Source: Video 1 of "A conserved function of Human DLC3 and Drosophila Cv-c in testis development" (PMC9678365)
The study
The authors ask whether the RhoGAP protein Cv-c, which also carries a lipid-binding StART domain, has a role in gonad development in fly embryos, using cv-c mutants, live imaging and human DLC3 variants.

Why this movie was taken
It is the control for live imaging of cv-c mutants. It shows a living male embryo heterozygous for cv-cC524 (a nonsense allele), from embryonic stage 14 to stage 16. Two GFP markers share the one green channel: nos-nod::GFP (a microtubule-binding GFP fusion) labels the germ cells, and six-moe::GFP (GFP fused to the actin-binding domain of Moesin) labels male-specific somatic gonadal precursors. They cannot be told apart by colour. Single panel; confocal, 40x oil objective, embryo mounted dorsally on the coverslip. The methods give 26-30 time points per movie and 20-40 Z sections 0.5-1 µm apart; the file has about 77 distinct frames, so how time points map to frames is unsure. No clock or scale bar is evident in the first and last frames; frame interval not stated.

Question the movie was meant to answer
How do the labelled germ cells and somatic gonadal cells move and arrange themselves in a control male embryo over these stages?

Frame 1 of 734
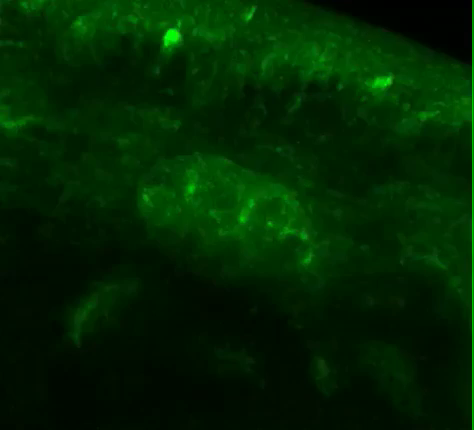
The embryonic testis is assembling here from two cell types of separate origin. Germ cells, which arise as pole cells and migrate through the gut wall, are wrapped by mesodermal somatic gonadal precursors; in males, a further group of male-specific precursors joins the posterior end (PMC2148063). From other work, coalescence depends on adhesion, including E-cadherin, and on somatic cells extending thin, dynamic processes that mesh around the germ cells (PMC3530444). That wrapping probably needs controlled actomyosin tension, so a RhoGAP such as Cv-c, which switches Rho GTPases off, is a plausible regulator. This heterozygote keeps one normal cv-c copy and sets the baseline for the mutants.

The gonad is already a compact cluster about twice as long as wide, with a smooth outer edge, so germ cells and soma have largely gathered. Inside, large rounded domains with weak, diffuse signal are probably germ cells carrying nod::GFP, or their nuclei. Short bright strands lie between them and curve around one round cell near one end, probably the posterior. Moesin-GFP in somatic cortex and processes would look like this; a six4-driven Moesin-GFP of this kind outlined the ensheathing precursors elsewhere (PMC3530444). Germ-cell microtubules carrying nod::GFP could also give strands, so these identities rest on shape, and gaps between strands do not show incomplete wrapping. The bright cells near the embryo surface lie outside the gonad and cannot be identified.

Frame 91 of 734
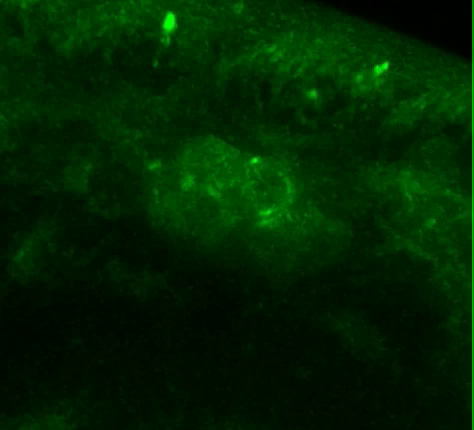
The testis stays together as one compact body while its labelled cortex is rearranged inside, as expected once coalescence gives way to local remodelling of contacts between germ cells and soma. At the probable posterior end, separate strands that earlier reached past the last round cell are no longer distinct. Brighter arcs now nearly encircle a round, dim-centred domain there, although a faint extension persists beyond it. If the arcs are Moesin-GFP, somatic cells are probably spreading actin-rich processes around a germ cell, which would require continual actin turnover under balanced Rho activity.

The enclosure is not a simple steady advance: a partial ring was present at the start, became hard to follow, then reappeared. A changing optical plane could therefore account for some of the apparent closure, and nod::GFP on microtubules near the germ cell's own cortex could also give an arc. No germ cell visibly leaves the cluster, so cohesion is the firmer finding.

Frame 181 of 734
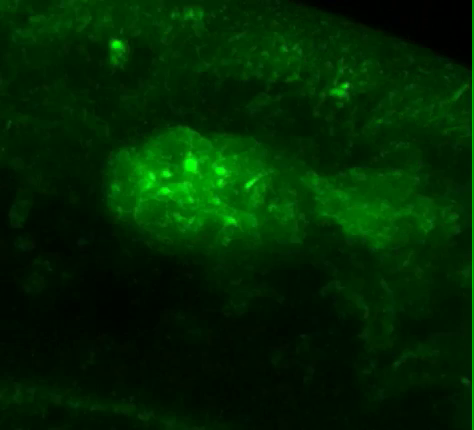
The testis keeps its cohesion while a labelled tissue mass behind it closes in on its posterior end. That mass condenses across a dark gap, then its leading edge advances about twice as far as the nearby surface cells move, until its signal meets the gonad. This is therefore not simple whole-embryo drift. A late cluster of somatic precursors, gut or fat body could all approach this way, and a changing depth may exaggerate the closure, so the tissue remains unidentified. The gonad's own forward shift is largely shared with surface cells, so it is not active gonad migration.

Inside, labelled contacts are remodelled, mostly in the core, where bright foci and short strands multiply between the large rounded cells. They are probably actin-rich somatic processes marked by Moesin-GFP wedging between germ cells; nod::GFP on clustered germ-cell microtubules could look the same. The foci change from one moment to the next, as expected of processes that are highly dynamic in other gonads (PMC3530444). The posterior ring opens into strands, re-forms and is lost again, so enclosure there is not progressive. A rounded lobe, perhaps one cell, stands out beyond that end, then becomes indistinct; it may have been drawn in or left focus.

The gonad brightens about one and a half times while the surface does not, through reporter accumulation or a better focal plane.

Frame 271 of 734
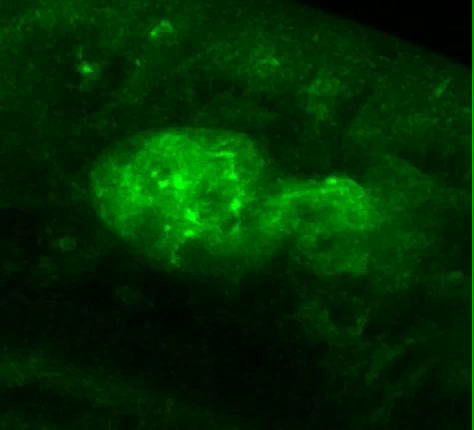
The testis is rounding into a compact ovoid, probably because adhesion and cortical tension draw its cells together. Its outline first loses the bulge of a surface cell and the notch beside it, and later its tapered posterior end becomes a sharper, blunt border. That last step is abrupt, so a changed optical plane may contribute.

The internal foci keep appearing and fading, but mid-interval several border dim, round domains, probably germ cell bodies or nuclei. This fits Moesin-GFP-rich somatic processes where cells meet, although nod::GFP in the germ cells themselves remains possible.

Behind the gonad, the tissue that already touches it draws together again and brightens, then shows a strong edge band, and by the end a continuous labelled bridge joins it to the posterior border. Male-specific precursors join at this end in other work, but as a cluster during stage 13 (PMC2148063), before this movie begins, and this mass is broad. It could equally be gut or fat body, with the precursors already attached. I see no cell cross into the testis, so this shows close apposition rather than incorporation.

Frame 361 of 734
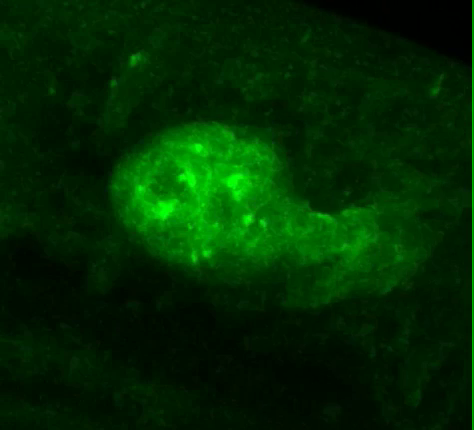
The testis holds its ovoid form and stays joined to the tissue behind it by a bridge of roughly constant width. That tissue loses its bright edge band, its dim gaps become less distinct, and it settles into a broader tongue lying deeper in the embryo. Its signal runs into the gonad's posterior border, which stays blunt mainly on the side facing the body surface. Somatic precursors joining the gonad would look like this, but so would neighbouring tissue overlapping in depth, and no individual cell can be followed inside.

Internally, foci bracket one round, dim domain near the posterior end, which then shrinks from view. Another, near the anterior end, persists over the second half with foci at its rim. The foci are probably somatic actin between germ cells, although a germ-cell nucleus surrounded by nod::GFP-labelled microtubules fits equally well.

The whole gonad, anterior and posterior borders alike, shifts posteriorly by about an eighth of its length while one nearby surface cell moves anteriorly and another hardly moves. This shift is therefore not simple whole-embryo drift, nor shortening of the gonad, though gut or body-wall movement could carry it passively.

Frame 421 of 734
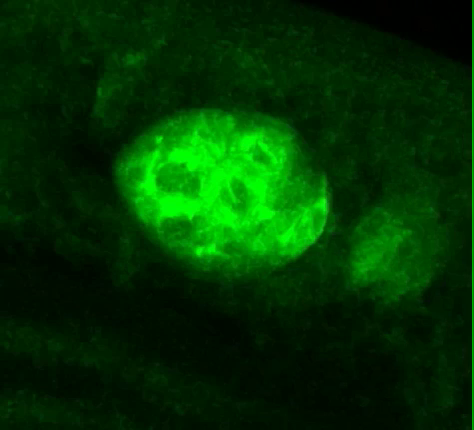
The testis now closes off a distinct posterior end. The bridge to the tissue behind it first narrows, then breaks; a rounded cap with a smooth edge emerges where the bridge met the gonad, and a bright rim finally lines it. Male-specific precursors have probably packed against the germ cells here, with Moesin-GFP marking a cortical actin boundary that tension smooths. The cap starts dimmer than the rest of the gonad and brightens faster. The notch between cap and main body narrows but does not close, because the rim's surface-facing tip still stands free.

The tissue behind is left as a weaker mass across a dim gap, so at least part of it is separate, perhaps gut or fat body. The part of the bridge nearest the gonad may have stayed behind as the cap. No single cell can be traced across, and a focal shift could contribute.

Inside, isolated foci give way to a brighter mesh around several dim, rounded domains. In the companion cv-c mutant movie, a germ cell lying alone outside the gonad shows fibrous signal around a dark nucleus. Much of this mesh is therefore probably nod::GFP on germ-cell microtubules around nuclei, with somatic processes among it, and signal saturation thickens it.

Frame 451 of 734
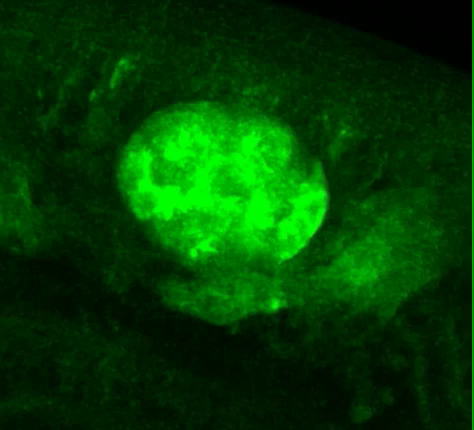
The testis keeps its posterior cap as a stable structure while contacts inside it are still being remodelled. The curved rim holds its place throughout and thickens inward into a crescent of bright patches around small dim spaces. This fits male-specific somatic precursors packed at that end with Moesin-GFP-rich cortices, though no cell outline proves it. The rim's surface-facing tip still stands free of the main body, so the cap remains partly distinct.

Inside, the strand crossing the central dim domain is lost, and bright patches merge around the anterior domain, whose edges blur. Somatic actin or germ-cell label may be accumulating, but saturation and depth overlap hide the boundaries.

A faint mass with a bright spot suddenly appears along the gonad's inner side, as other tissues come into view elsewhere and the surrounding signal rises with them. A shift in imaged depth or in signal level is likelier than cell arrival, so I would not read it as recruitment or as cells leaving the gonad.

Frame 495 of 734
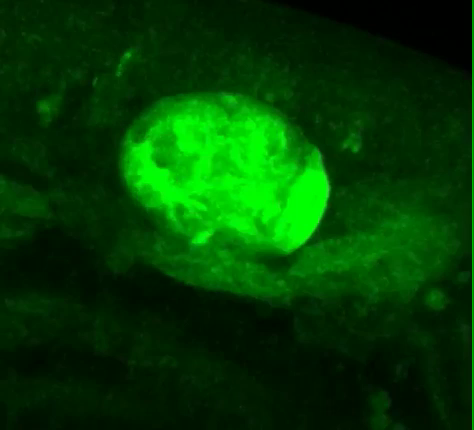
The male-specific somatic precursors have probably consolidated into a distinct posterior compartment of the testis. The crescent of separate patches fills in quickly, with only small dim spaces left at first. It then becomes a nearly solid cap with a straighter front against the germ-cell region, and its thin inner tip ends up blunt. Tighter packing, flattening against the germ cells and stronger six-moe::GFP expression could all contribute. The cap stays in place as it fills, which argues against late arrival of a large group of cells. Saturation hides the cell borders, so I cannot count cells or measure actin.

The surface-facing notch closes to a dim seam, so the two compartments now share an almost continuous outline without visibly mixing. The rest of the testis keeps its changing mesh, and the anterior dim domain regains clear edges, as expected around an enclosed germ cell or its nucleus.

The faint mass beside the gonad persists as an elongated band, so it is probably neighbouring tissue, with no visible exchange of cells.

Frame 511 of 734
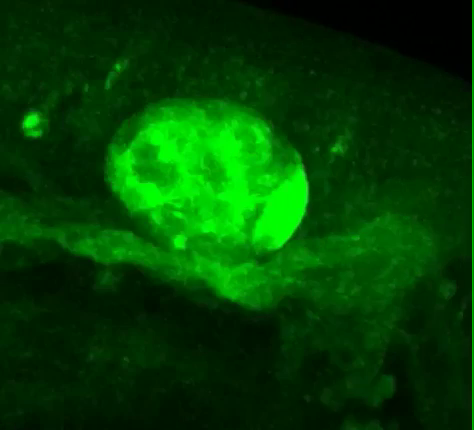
The testis keeps its germ-cell region and its probable male-specific precursor cap as adjoining but separate compartments. The cap stays solid, and its thin surface-facing extension dims but can still be traced as a faint rim. A dim seam now shows more clearly along the inner half of its front, so the labelled cells have not visibly spread among the germ cells. Adhesion within the cap and tension along its border could hold this boundary. In other work, male-specific precursors still lie at the posterior end of the stage-15 testis (PMC2148063).

Within the germ-cell region, the anterior dim domain broadens and another opens centrally, while the mesh between them thins in places. This fits enclosed germ cells or their nuclei with shifting somatic processes, but the change comes in one step, so a new depth is equally likely.

The inner-side tissue now runs as a continuous band past the gonad, supporting neighbouring tissue such as gut or fat body rather than recruited precursors. Surface cells share most of the gonad's anterior shift, so it is mainly passive.

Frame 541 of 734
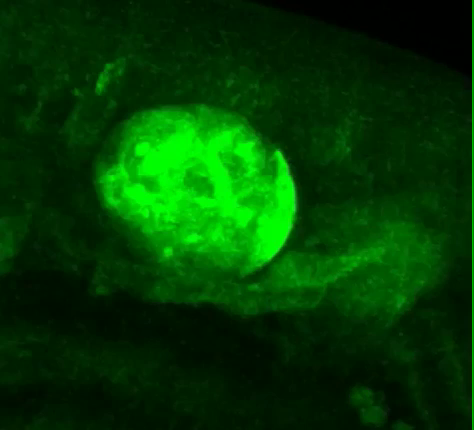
The probable male-specific precursors now look like a thin cup fitted over the posterior end of the testis rather than a thick plug. The cap keeps its place and smooth outer edge, but its front turns from straight to concave. Its surface-facing tip brightens first, then the inner end draws out to a point, making a crescent tapered at both ends. These cells may be flattening and spreading along the germ-cell region through adhesion and actin remodelling. However, surface cells and the inner-side band change abruptly at the same time, so a new depth could show another part of the same cup.

The seam blurs along the inner half of the front while a gap opens beside the tip, so the boundary persists unevenly.

Among the germ cells, the large anterior dim domain fills in while the central one gains a sharper rim and a thick bright strand beside it. Somatic processes may be rearranging, or different germ cells are being sampled. No cell visibly leaves the testis.

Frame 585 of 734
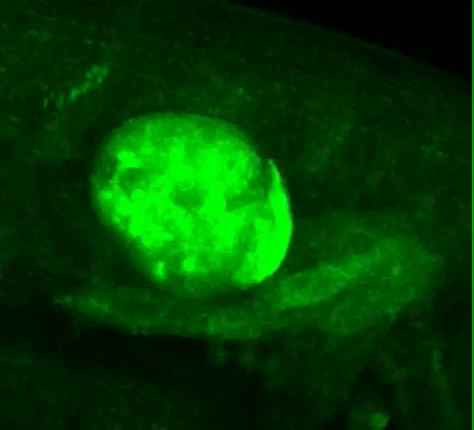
The probable male-specific precursors remain attached as a posterior cap, but its shape fluctuates rather than flattening steadily. The cap briefly looks thinner and broken into a surface-facing tip, a main body and a separate inner fragment; it then returns as one piece with a thick, blunt inner half and a thin tip. That reversal weakens my earlier idea of progressive spreading. The cells may be adjusting cortical tension and contacts, but different depths through an uneven cup would explain it as well.

Among the germ cells, the bright mesh spreads through the interior, then recedes and reopens dim central and anterior domains, consistent with enclosed germ cells or their nuclei. A weaker, smooth-edged layer shows more clearly outside the mesh, perhaps germ-cell cytoplasm or thin somatic covering.

The inner-side band becomes slender and a dim gap opens between it and much of the testis, further supporting separate neighbouring tissue. The testis stays intact, with no visible mixing of cap and germ-cell region.

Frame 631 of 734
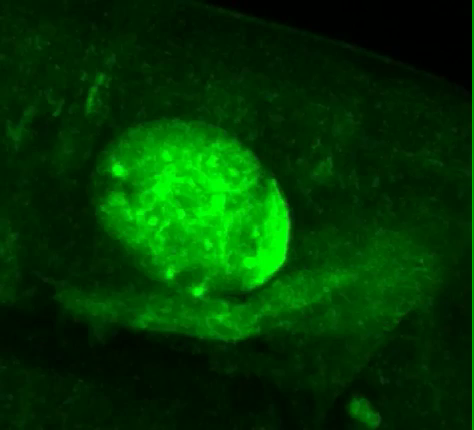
The testis keeps its two-part organisation while a finer network becomes visible among the germ cells. Broad bright patches first resolve into thin strands. A continuous bright ring then surrounds the central dim domain, and finally dimmer, fine strands and small foci replace it. The strands fit Moesin-GFP in thin somatic processes between germ cells, though nod::GFP-labelled germ-cell microtubules could contribute. The ring comes and goes as surrounding tissues change in step, so different depths are likelier than wrapping and unwrapping. Weaker signal and less saturation also expose detail, so the finer mesh need not be newly built.

The probable male-specific precursors remain a tapered posterior crescent. A faint fibrous layer briefly shows outside it, perhaps a thin somatic covering, and at the end a strand stands in front of it across a dim gap, so the boundary persists.

Two bright foci persist at the inner margin, one close to the neighbouring band. They could be somatic contacts or cell fragments, but neither shows a cell leaving the testis.

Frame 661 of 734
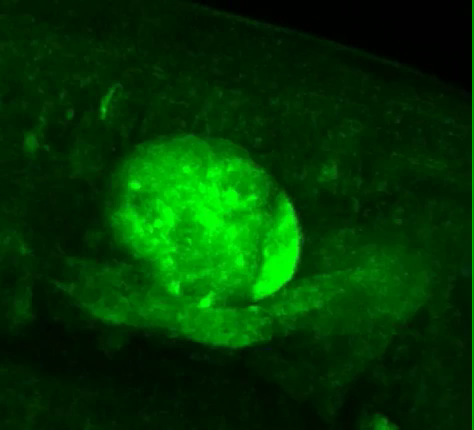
The probable male-specific precursors now meet the germ-cell region along a clean, continuous border, the clearest sign so far that they form a separate terminal compartment. A patch that adjoined the cap's front first appears as a distinct focus across a dim gap. The gap then narrows to a seam along the whole front, leaving a smooth-edged crescent that is broad on its inner side. Adhesion among these cells and tension at their border could straighten it, although the focus might instead be a process at another depth, so I would not call it a cell leaving the cap.

Among the germ cells, the mesh thins to scattered patches and fine strands, then brightens again, so there is no net loss of processes. Two shallow lobes now show on the surface-facing margin, probably germ cells bulging under a thin somatic cover.

The testis drifts posteriorly and inward with cells outside it, so this movement is largely passive. The neighbouring band bends beneath it without visibly merging.

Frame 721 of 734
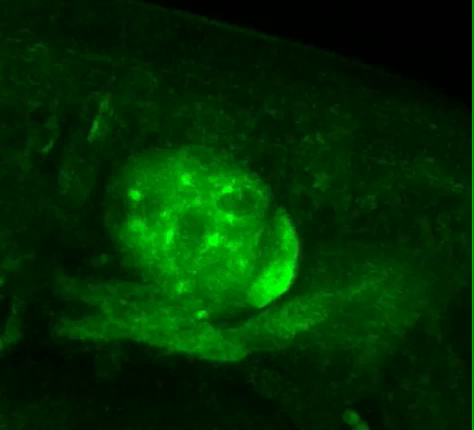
The testis ends up as enclosed germ cells capped by a distinct somatic compartment, and some of its internal contacts now hold their places. The broad mesh resolves into discrete foci joined by fine strands around round, dim domains. A few foci can be recognised repeatedly, near the anterior edge and along the inner margin, and later beside the central domain, while others come and go. They are probably Moesin-GFP-rich junctions where somatic processes meet between germ cells, although microtubule-rich sites carrying nod::GFP would also fit; the dim domains are probably germ-cell nuclei. The signal weakens in the surface tissue as well, so the sharper foci partly reflect less saturation rather than loss of processes, and a ring around a domain near the cap comes and goes, probably with depth.

The probable male-specific precursors keep their crescent. A lengthwise dim line briefly splits it, which suggests elongated cells packed side by side, though no complete cell outline shows. A dimmer strip separates the cap from the labelled mesh, possibly germ-cell cytoplasm or unlabelled soma.

A dark gap widens between the cap's inner end and the neighbouring band, which supports separate tissues. No cell visibly leaves the testis.

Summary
An embryonic testis forms as somatic gonadal cells gather and ensheathe germ cells. In other work, this depends on adhesion and the actin cytoskeleton (PMC3530444); in males, extra somatic precursors join posteriorly (PMC2148063). Times are frame numbers across stages 14–16, because no clock is shown.

At frame 1, the gonad was already a cluster about twice as long as wide, with strands between its large, dim cells. From about frame 105, labelled tissue behind it condensed and advanced, touching it by 181 and joined to it by a bridge from 271 to 361. The bridge broke between frames 375 and 391, leaving a smooth posterior cap, probably male-specific precursors. The gonad was by then about 1.4 times as long as wide. The cap filled by frame 495, was a tapered crescent by 541, and showed a clear border with the germ-cell region at 661. Inside, strands and foci, from somatic actin, germ-cell microtubules or both, surrounded round domains that were probably germ-cell nuclei. At frame 721, discrete foci, fine strands and the cap remained. Brightness was highest around frames 465–601 and then fell. Surrounding tissue shared some of the late rise and the fall, so these partly reflect imaging.

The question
The movie answers this partly. The testis clearly stays together, rounds up (frames 1–391) and ends with two regions: germ cells within a labelled mesh, and a compact posterior crescent, probably male-specific precursors (495, 541, 721). No cell visibly leaves the testis, whereas in the companion cv-c mutant movie germ cells bulge and separate from the gonad. The two regions do not visibly mix. Much of the whole-gonad drift is shared with surface cells, except a posterior shift between frames 271 and 361.

How individual cells move is not answered. The single green channel leaves identities resting on shape and position, saturation hides borders, and depth changes mimic movement. Precursor entry was not followed: the part of the bridge nearest the gonad may have become the cap, or precursors may have joined before filming and brightened in place. One control embryo cannot by itself show what Cv-c does.

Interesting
1. A dim strip separates the cap from the germ-cell mesh (frame 721). It could be an adhesion or tension boundary, unlabelled soma, or germ-cell cytoplasm. The separation is fairly certain, its cause is not. Two-colour labelling with Vasa, E-cadherin and myosin, followed by laser cuts at the border, would test this.

2. The mesh and foci around dim domains (421–721) may come from either marker. In the companion mutant movie, a germ cell outside the gonad shows fibrous signal around a dark nucleus, so part of the mesh is probably nod::GFP. I am fairly sure the structures are real, and unsure of their identity. Imaging each marker alone, with photobleaching to measure turnover, would distinguish them.

3. Labelled tissue abuts the gonad, bridges to it (271–361), then separates as the cap appears (391). It could deliver precursors, or be gut, fat body or muscle passing by; later a band of similar brightness curves beneath the gonad (721). The contact and its loss are fairly certain, within the limits of depth, and any transfer of cells is speculative. Photoconverting cells in that tissue before contact, with a Sox100B marker for male-specific precursors, would show whether any enter the cap.

